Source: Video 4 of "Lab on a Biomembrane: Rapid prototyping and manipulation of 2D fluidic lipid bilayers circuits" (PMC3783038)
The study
The authors use a multifunctional pipette, which confines a small flow of solution at its tip, to deliver small lipid vesicles (25–50 nm) onto solid surfaces and to make and manipulate supported lipid films. There are no cells.

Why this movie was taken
It shows two further applications, matching Figure 5. It opens with a title card. In one experiment, DOTAP vesicles and then fluorescent POPC-488 vesicles are deposited, and the pipette's middle channel is switched from injection to aspiration; confocal fluorescence reports the POPC-488 vesicles, and a transmission image shows the pipette tip. In the other, fluorescently labelled DOTAP vesicles are dispensed for about 10 min onto a circular area joined to a lane patterned in SU-8 photoresist, on a surface pre-coated with POPC; fluorescence reports the labelled lipid. The movie is time-lapsed; frame interval and exact panel layout are not stated. Scale bars in the matching figure are 100 µm.

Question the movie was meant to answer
How do the surface-associated vesicles respond to aspiration, and where and how does the labelled lipid move on the patterned surface?

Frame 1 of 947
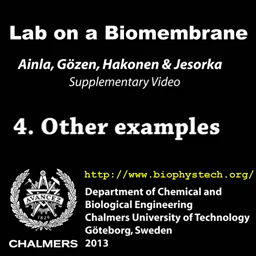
The system is a cell-free lipid film assembled from vesicles 25–50 nm across, far too small to resolve singly, so fluorescence will report populations of labelled lipid. DOTAP is a cationic lipid and POPC is zwitterionic. In other work, vesicles landing on a solid either stay intact or, if adhesion is strong enough, flatten, rupture and fuse into a continuous film. Within a fluid film lipids diffuse sideways, typically at around a square micrometre per second, whereas intact adsorbed vesicles stay put unless something pulls them. The multifunctional pipette confines vesicle delivery to a small zone beneath its tip.

Two tests follow. In one, POPC-488 vesicles are laid down after DOTAP, then the middle channel switches to aspiration; their response should show whether they are loosely held and removable, or anchored, perhaps through the DOTAP beneath. In the other, labelled DOTAP is fed onto a circle joined to an SU-8 lane pre-coated with POPC. Signal advancing along the lane would suggest lipid spreading or mixing within the film, though vesicles carried by flow must be excluded.

No lipid is visible yet: this frame is only the title card, so it reveals nothing about the starting state of either film.

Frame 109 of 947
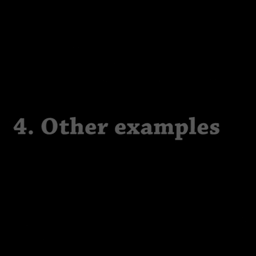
Neither lipid system has appeared yet: the title card simply fades out over this interval, so the darkness here is an edited transition and not a surface free of labelled lipid. Nothing can be concluded about how the DOTAP or POPC-488 vesicles adsorb, whether they rupture, or how mobile they are, and the fading says nothing about bleaching or removal of lipid. The first real evidence will be the starting distribution of labelled lipid around the pipette tip or on the patterned surface, against which any later loss or spreading has to be judged.

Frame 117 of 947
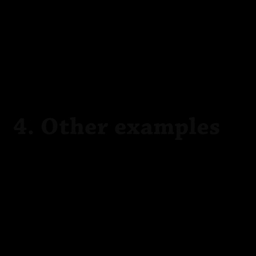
The lipid system is still not on view: only the title card finishes fading, and even with the frame strongly brightened no labelled vesicles, pipette tip or patterned lane appear beneath it. This interval therefore adds nothing about how DOTAP or POPC-488 vesicles attach to the surface or whether their lipid is mobile, and the darkness cannot serve as a lipid-free baseline for the experiments to come.

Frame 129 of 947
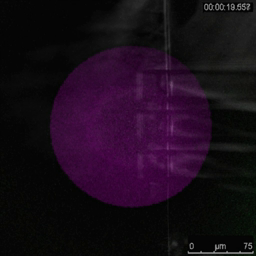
The first lipid experiment is now on view near 19.6 s on its clock, with a DOTAP film apparently already in place and POPC-488 delivery only just detectable. The transmission image shows the pipette's three channel outlets, and just ahead of the middle one is centred a disc about 185 µm across. It is probably labelled DOTAP: in another movie of this study, DOTAP-655 dispensed alone makes an equally round, sharp-rimmed disc that spreads outward. Cationic DOTAP adheres strongly to negatively charged solids, and a sharp rim suits a film advancing over bare surface better than scattered vesicles.

The pipette outlines show through the disc because the transmission image is overlaid on it. One frame says nothing yet about the film's continuity or whether it is still spreading.

Inside the disc, a faint arc ahead of the middle outlet bounds a zone where POPC-488 signal is only slightly above its surroundings. Vesicles may be starting to settle there. One frame gives no direction of flow, so injection and aspiration cannot be told apart yet.

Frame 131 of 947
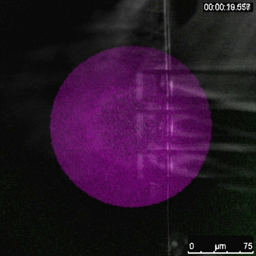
POPC-488 vesicles have begun to settle ahead of the middle outlet, while the DOTAP film itself probably did not change. The disc roughly doubles in brightness across its whole area while its rim stays fixed, and the scale bar and faint background lift too, so this is the clip still fading in. DOTAP arriving from an outlet, or a film spreading outward, should instead brighten locally or push an edge forward.

Within the disc, the dim, grainy zone ahead of the outlet is a real POPC-488 patch. Its signal now stands about 20% above the surrounding film, a larger margin than before, so the rise is more than the fade-in. The crescent roughly 50 µm ahead of the outlet marks its outer border, as expected if the pipette's confined flow sets where vesicles land.

The signal is growing in place and not drawing toward an outlet, which suits injection. Aspiration is not evident yet. The clock reads about 19.6 s.

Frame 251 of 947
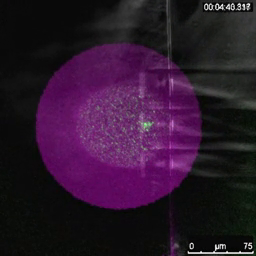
POPC-488 vesicles settle on the DOTAP film as separate particles, and a minority then gathers into one dense cluster at the middle outlet. By 1:05 they fill an oval about 100 µm across; their punctate signal suggests they stay largely intact. The oval brightens until about 1:45, then levels off just as "Trap" appears, so injection probably gives way to aspiration there. The cluster builds from about 2:00 and is most compact near 3:07.

The surrounding speckles hold position to within about 1 µm while it builds, and no depleted ring opens around it. Aspiration therefore seems to collect mobile vesicles, or vesicles still in solution, and leaves the anchored majority in place. In other work, vesicles tethered to a fluid bilayer are carried along by shear flow (PMC8517973), so sliding over the film is possible, but individual paths are unresolved.

The disc, speckled oval and cluster later shift together about 14 µm relative to the tip outline, mainly between 3:07 and 4:07, so the cluster is attached to the surface and not lodged in the channel. It then starts to loosen: by 4:40 its peak has dimmed by about a fifth and it is broader, without losing total signal. The DOTAP disc widens about 3%, consistent with slow spreading.

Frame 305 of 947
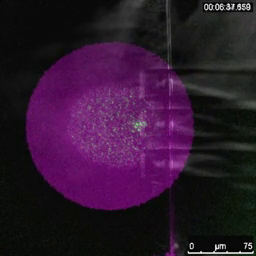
The POPC-488 cluster, already loosening, opens a little further, while the surrounding vesicles stay anchored to the surface. Between 4:40 and 6:37 its peak dims by another seventh and separate spots become clearer inside it, yet its total signal hardly changes. The vesicles are therefore parting more than leaving, which suggests that aspiration had packed them together without fusing them. The pull has probably weakened, or the cluster has been carried out of its strongest zone. I cannot confirm that flow has stopped.

The cluster, speckled oval and DOTAP disc again move together, about 10 µm away from the outlets, while the tip outline stays fixed. Recognisable speckles keep their relative places, and the shift comes as two abrupt steps near 5:06–5:19 and 5:58–6:24. That fits the whole surface moving beneath the pipette better than lipid flow or diffusion.

The disc also widens slightly, by about 1%, consistent with the DOTAP film continuing to spread slowly. The speckles dim somewhat, but no cleared track appears, so bleaching or a focus change is as plausible as vesicle loss.

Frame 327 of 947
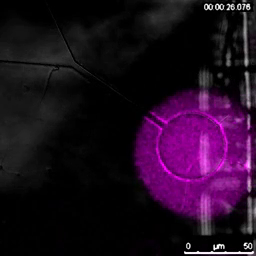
The second experiment has begun, and labelled DOTAP vesicles are being delivered over the circular SU-8 pad. Between 0:19.6 and 0:26.1 the label brightens across a zone about 95 µm wide that spills well beyond the roughly 50 µm pad. Its edge hardly moves, so supply within the pipette's confined flow explains this better than an outward-spreading film. The clip's fade-in probably adds some brightness, and signal from vesicles still in solution cannot be separated from adsorbed lipid.

DOTAP label is strongest along the pad rim and the nearby lane walls. Vertical sidewalls probably stack more lipid into each image point, or collect vesicles. The lane interior stays dark even at its mouth, and the branching lanes beyond carry no visible label, so lipid has not detectably advanced along them.

This DOTAP signal shares the earlier disc's fluorescence channel, strengthening the DOTAP reading there; its softer boundary here looks less like a film front.

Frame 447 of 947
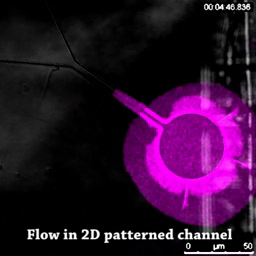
The DOTAP lipid is now spreading along the patterned lane as a film, after first thickening around the pad. Between 0:26 and 1:12 the delivery zone brightens by more than half, its soft rim sharpens and moves out about 3 µm, as if adsorbed vesicles were joining into a film with a real edge. From 1:12 to 4:47 that rim gains only about 2 µm, while the lane front advances about 24 µm, slowing from roughly 0.14 to 0.09 µm/s. The front stays sharp and follows the lane closely. That favours lipid drawn forward by adhesion, fed from the pad, over vesicle drift or simple diffusion, which should leave a graded tail. Its tip remains about 35 µm short of the branch.

DOTAP also forms a bright collar outside the pad rim. It begins near 0:45 as a thin line along the rim, grows outward in lobes, mostly by 1:12, and then widens more slowly to about 10 µm. It probably holds more lipid per area, perhaps extra layers. Its radial spurs follow fine lines visible earlier, probably cracks in the resist, so which side of the rim is SU-8 is less certain than I assumed. The pad interior stays comparatively dim, as does the lane core near its mouth.

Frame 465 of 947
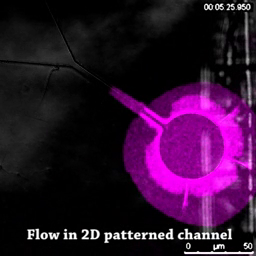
The DOTAP film keeps creeping along the lane while lipid around the pad stays nearly in place. Between 4:47 and 5:26 its leading edge gains about 3–4 µm at a fairly even pace, or roughly 0.09 µm/s, close to the recent average, so the film shows no clear further slowing. It is still about 30 µm short of the branch, and its tip stays about 6 µm wide, close to the spacing of the lane walls.

The delivery zone's outer edge does not measurably move, and the collar widens by less than a micrometre. A general swelling of the pipette's supply zone therefore cannot explain the lane advance. More likely, adhesion at the front draws lipid from the pad side. At a typical bilayer diffusion rate, label should blur over nearly 10 µm in this time, yet the edge remains fairly compact, perhaps slightly fainter at its tip. This suggests the DOTAP film displaces the POPC coating more than it mixes with it, though the unlabelled POPC cannot be seen.

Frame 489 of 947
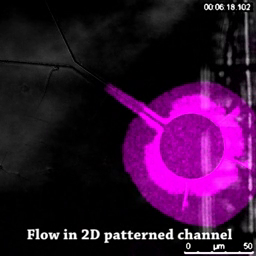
The DOTAP film keeps advancing along the lane, adding roughly 4 µm between 5:26 and 6:18. That is about 0.08 µm/s, too close to the previous rate to establish slowing. If adhesion pulls the front while drag builds along the film behind it, the speed should fall only gradually: the film already reaches about 50 µm from the pad mouth, so 4 µm adds little resistance. The front remains nearly 30 µm short of the branch.

Outside the lane, the delivery zone and collar each expand by about a micrometre or less, so the lane still guides most of the visible advance. Behind the front, though, the labelled strip is now nearly 8 µm wide, a little beyond the walls, so some lipid probably creeps onto the lane's borders.

The leading few micrometres are fainter than the film behind, so some mixing with the unlabelled POPC remains plausible alongside displacement. Pad and collar brightness rises and falls together without a lasting trend, which does not indicate pulsed lipid delivery.

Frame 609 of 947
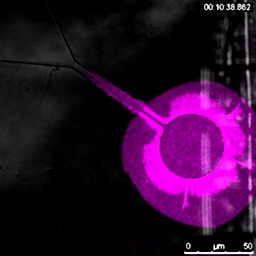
The DOTAP film keeps creeping along the lane, but its leading part becomes more dilute. Between 6:18 and 10:39 the faint limit of the label gains about 17 µm without an abrupt pause, leaving it roughly 12 µm short of the branch. The average is about 0.065 µm/s, slightly below the earlier 0.08 µm/s. The brighter part of the film advances much less, only about 7 µm, so a front that was nearly a step at the start now tapers over about 15 µm.

That change of shape weakens my case for displacement. A film pushed forward by adhesion should keep its edge, whereas DOTAP mixing with the POPC coating should grade out like this. Lipid behind the tip dims by about a fifth, twice as much as the pad, which also fits label being diluted or stretched over a longer path. Film thinning or bleaching could contribute.

The delivery zone and collar widen by only about 1–1.5 µm, so transport remains concentrated along the lane, where the labelled strip has also broadened slightly over the borders. The branches remain unlabelled.

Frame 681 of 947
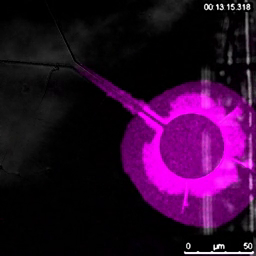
The labelled DOTAP film has nearly reached the branch, still guided by the lane although label now spreads over its borders: behind the tip the strip is about 9 µm wide, nearly twice the wall spacing. Between 10:39 and 13:15 its faint front gains about 8–9 µm, between 0.05 and 0.06 µm/s, and now lies within a few micrometres of the junction. Neither branch carries visible label, so how the film divides there is untested. The advance looks steady and only slightly slower than before, as expected if drag builds with film length. The front remains dilute and graded, which keeps mixing with the POPC coating likely, with diffusion perhaps carrying part of the label.

The delivery zone and collar widen by about a micrometre or less. If the roughly 10 min of dispensing began near the start of this clock, supply has probably ended, yet the zone around the pad persists and the lane front still moves. That would suggest the label is mostly surface-bound lipid, with the film drawing on a reservoir already deposited there. The lower spur may extend a faint 2 µm, too little to establish creep along its crack.

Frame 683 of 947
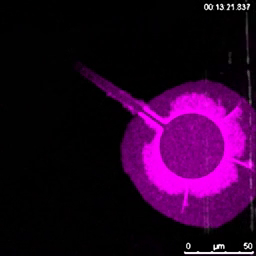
The DOTAP film does not measurably change over these 6.5 s. At the recent 0.06 µm/s its front should gain only about 0.4 µm, too little to resolve. The pad, collar, spurs and outer delivery zone all keep their shape and brightness.

What drops is the transmission signal. The pipette features, lane edges and both branches fade together, while the remaining pipette lines stay in place. This points to an illumination or detector change more than sideways movement of the tip, although lifting or defocusing it cannot be excluded. It therefore does not show that delivery stopped.

With that overlay reduced, the label itself is easier to read. The pale patches and streaks on the collar and pad were mostly transmission contrast, not uneven lipid. The film's faint end lies almost at the former position of the branch point, its last few micrometres still dilute, which fits continued mixing with POPC. No label is visible along either branch.

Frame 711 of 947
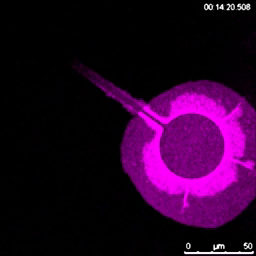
The DOTAP film probably keeps spreading along the lane, though very dilute at its tip. Over 59 s the faint limit of the signal moves about 2–3 µm, near 0.04 µm/s and a little below the recent pace, but the tip is so dim that its exact position is uncertain. It now lies at or just past the former branch point. With the lane outlines no longer visible, I cannot say whether lipid has entered either branch.

The lane and the pad interior dim by about the same amount, some 12–15%, while the delivery zone outside them holds or brightens slightly. Dilution by POPC alone would not be expected to dim the pad as much as the lane in a minute. A slow focus drift fits better if pad and lane floors lie at a different height from the surface around them. Lipid draining from both could add to it. Bleaching alone should have dimmed the zone too.

The collar, spurs and delivery zone keep their outlines, supporting surface-bound lipid over vesicles suspended in flow. The collar is probably too near display saturation to reveal modest depletion. Whether the pipette has been lifted also remains unresolved.

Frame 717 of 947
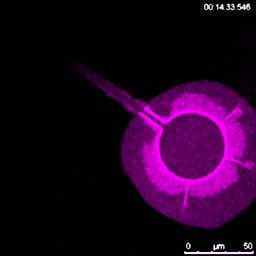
The DOTAP film probably keeps nearly the same layout over these 13 s, because the sudden dimming is too fast and widespread for lateral transport. The pad and delivery zone lose about a fifth of their signal, the collar falls too, and the outer lane loses about a third, yet all boundaries and the lane's faint tip hold position. At the recent pace the front would gain under 1 µm, too little to resolve. Lipid draining into the lane would have to cross tens of micrometres within seconds; vesicles lost from solution would not dim the bound film so broadly.

The drop sets in partway down a single picture, so structures scanned later are already dimmer than those scanned just before. That points to an abrupt focus jump or a laser or detector change, not to anything the lipid did.

Less saturated, the collar resolves into a fairly even plateau ending in a step, consistent with extra bilayers. A narrow bright rim, about 2–3 µm wide, stands apart from it and continues along the lane mouth, strengthening the view that lipid coats or collects on the sidewalls.

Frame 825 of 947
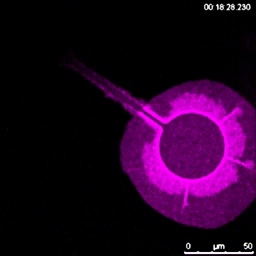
The labelled DOTAP film has reached the junction and appears to be entering both branches. Its very faint end, close to a single taper at 14:33, flares from about 15 min and now splits into two short prongs, one along each arm and each only about 5–8 µm long. Both arms receiving label suggests that the film follows the available surface rather than being swept one way by flow.

The advance averages only about 0.02–0.03 µm/s, slower than before. Sharing lipid between two arms, growing drag and weaker supply could all contribute, though a tip this dim may hide the true front.

The outer lane now shows two brighter edges. Its core keeps nearly the same signal; the contrast comes mainly from the edges, which brighten and reach a little farther out, to nearly 10 µm across. Lipid probably travels or collects along the walls and borders faster than the lane floor gains label, although a focus shift could exaggerate the difference. Pad and collar keep their shape and the delivery zone widens by only about a micrometre, so most lipid there remains surface-bound. The spurs' changing ends show no consistent growth.

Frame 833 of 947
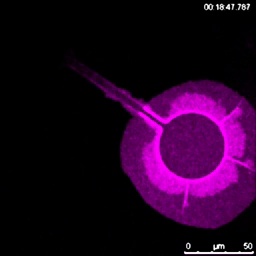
The DOTAP film probably keeps nearly the same distribution over these 20 s; at its recent pace the front would gain only about 0.6 µm, too little to resolve. A faint thin line beyond the blunt end of the upper spur becomes easier to see, but the lower spur already had its faint tail and does not lengthen measurably, and the remaining spur keeps its shape. Lipid is therefore not advancing along the cracks. Small changes in focus or noise explain such flickering ends better, with dilute lipid already lining the finer parts of the cracks.

The whole label, collar and pad together, brightens by roughly a tenth and falls back within the interval with its outlines fixed, which also argues for detection or focus and against lipid moving in and out.

The two bright lane edges look less separate in places, but on average the core stays at about two-thirds of their level. One prong at the junction has faded almost to background, so my earlier reading that the film was entering both branches should be treated as tentative.

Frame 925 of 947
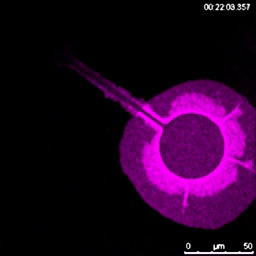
The labelled DOTAP film is spreading very slowly into both branches, which restores the two-arm reading I had made tentative. Over about 3 min 16 s the faint fork at the junction opens wider, and each prong gains roughly 5–8 µm, near 0.03–0.04 µm/s. The arms stay similar in length, so lipid probably divides along the available surface rather than following a one-way flow. They barely rise above background, so the true front may lie farther on.

The lane behind them changes little. Its signal stays nearly steady relative to the pad, and its core remains at about 60% of the level of its edges. That suggests the lane is now close to a slow, nearly steady transport of lipid, with more label held at or beside the walls than on the floor.

The collar brightens until about 20:58 and then falls back with its outline fixed, and the pad does the same, which points to focus or detection rather than lipid exchange. The delivery zone gains only about 1 µm, and the spurs show no lasting growth, so most lipid around the pad remains surface-bound.

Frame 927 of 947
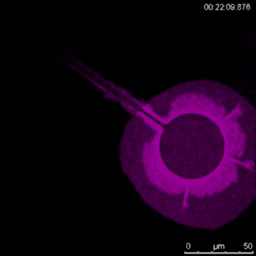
The labelled DOTAP film probably stays the same over these 6.5 s. Signal falls across the pad, collar, delivery zone and lane together, but the clock and scale bar dim as well, so the clip is fading out and lipid is not being lost or bleached. At the recent 0.03–0.04 µm/s, each arm at the junction would gain only about 0.2 µm. The prongs instead look shorter, because such dilute label drops out of sight first as the picture dims. That also shows how far the apparent front depends on detection, so the earlier speeds are safest as estimates for the visible limit of the label.

The collar's ragged outline, the spurs and the delivery edge hold position, as expected for surface-bound lipid. The brightest label near the lane mouth runs on from the collar as two bands flanking a dim core, so lipid follows the lane's borders as well as its floor.

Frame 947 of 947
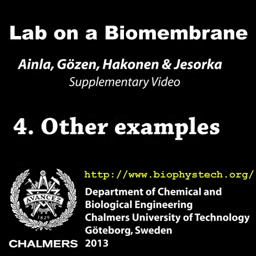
The labelled DOTAP film is no longer on view, because the closing title card replaces it. The cut says nothing about lipid loss, and the last usable state is the one near 22 min, with faint label about 90 µm from the pad mouth and just inside both branches.

Taken together, the lane front covered roughly 43 µm by 4:47, 67 µm by 10:39 and 90 µm by the end, close to growth with the square root of time. Adhesion-driven spreading with growing drag predicts this, but so does diffusion of label through the existing POPC film at around 1–2 µm²/s; 2–3 µm²/s was measured for a dye in another fluid supported bilayer (PMC4704007). My earlier reliance on the slowing as support for adhesion was therefore too strong. The shape of the front says more: almost a step at 4:47, it was graded over some 20 µm by 13 min while its brighter part stalled 50–60 µm from the pad. That suggests spreading first and mixing later. In another movie of this study, DOTAP delivered into a POPC film likewise blends outward as a gradient.

In the first experiment, aspiration gathered some POPC-488 vesicles into a cluster that later loosened, whereas most stayed anchored and did not measurably move.

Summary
This cell-free system builds surface lipid layers from vesicles delivered under a flow-confining pipette. In the first experiment, a DOTAP film about 185 µm wide received POPC-488 vesicles, which were already detectable at 0:20 and filled a speckled oval about 100 µm across by 1:05. Their signal levelled off near 1:45, when "Trap" appeared, and a cluster then built up at the middle outlet from about 2:00, densest near 3:07. The surrounding speckles did not measurably move. The cluster began to loosen by 4:40, after the surface had shifted beneath the pipette, and opened a little further by 6:37 without losing signal. Aspiration therefore probably packed mobile vesicles without fully fusing them.

In the second experiment, on its own clock, labelled DOTAP covered the pad and surroundings within the first minute, and the soft edge of this zone sharpened. A brighter collar grew outward from the pad rim, and label advanced along the lane: about 43 µm from the pad mouth by 4:47, 67 µm by 10:39 and 90 µm by about 22 min, with a faint fork at the branch. After its first minute the outer zone grew only a few micrometres. Lateral lipid movement along the lane explains this better than vesicle drift, with spreading early and mixing with POPC probably increasing later.

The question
The movie answers it partly. For aspiration, frames 251 and 305 show some POPC-488 vesicles gathered at the middle outlet and later loosening, while most stayed anchored in place. The switch can be set near 1:45, where accumulation stops. Whether the gathered vesicles slid over the film or came from solution is not resolved, so gathering by inward flow is inferred.

For the patterned surface, the route is clear: frames 447 to 711 show DOTAP label guided along the lane and its borders toward the branch, and frames 825 and 925 suggest it divides between both arms. The mechanism is not settled. Front distance grew roughly with the square root of time, which both adhesion-driven spreading and diffusion through POPC predict. The front's shape adds to this: nearly a step at frame 447, graded over some 20 µm by frame 683, which favours mixing later on.

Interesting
First, the collar is an even plateau ending in a step, clearest at 14:33 (frame 717). It could be extra bilayers, or a different lipid arrangement where the surface changes between glass and resist. I am moderately sure of the step but unsure of its cause. Calibrated intensity, atomic force microscopy and bleaching recovery inside and outside the collar would test this.

Second, the lane has a dim core near its mouth, and farther out its core falls from nearly equal to its edges to about 60% of them, while the labelled strip widens from about 7 to 10 µm, roughly twice the wall spacing. Lipid may collect on or move along the sidewalls and borders, or the floor may be diluted by POPC. Confidence is good for the widening and moderate for its cause. Confocal stacks and a differently labelled POPC would help separate these.

Third, POPC-488 vesicles on the same DOTAP film behave differently: some are trapped, while most do not move and no depleted ring opens as the cluster builds. The trapped ones may be weakly bound, or may have come from solution; the rest may be held by more bonds or partial fusion with DOTAP. Confidence is moderate that the rest are anchored and low on why. Tracking single vesicles under stepped aspiration, with varied DOTAP fraction and a lipid-mixing or contents-leakage assay, would test this.

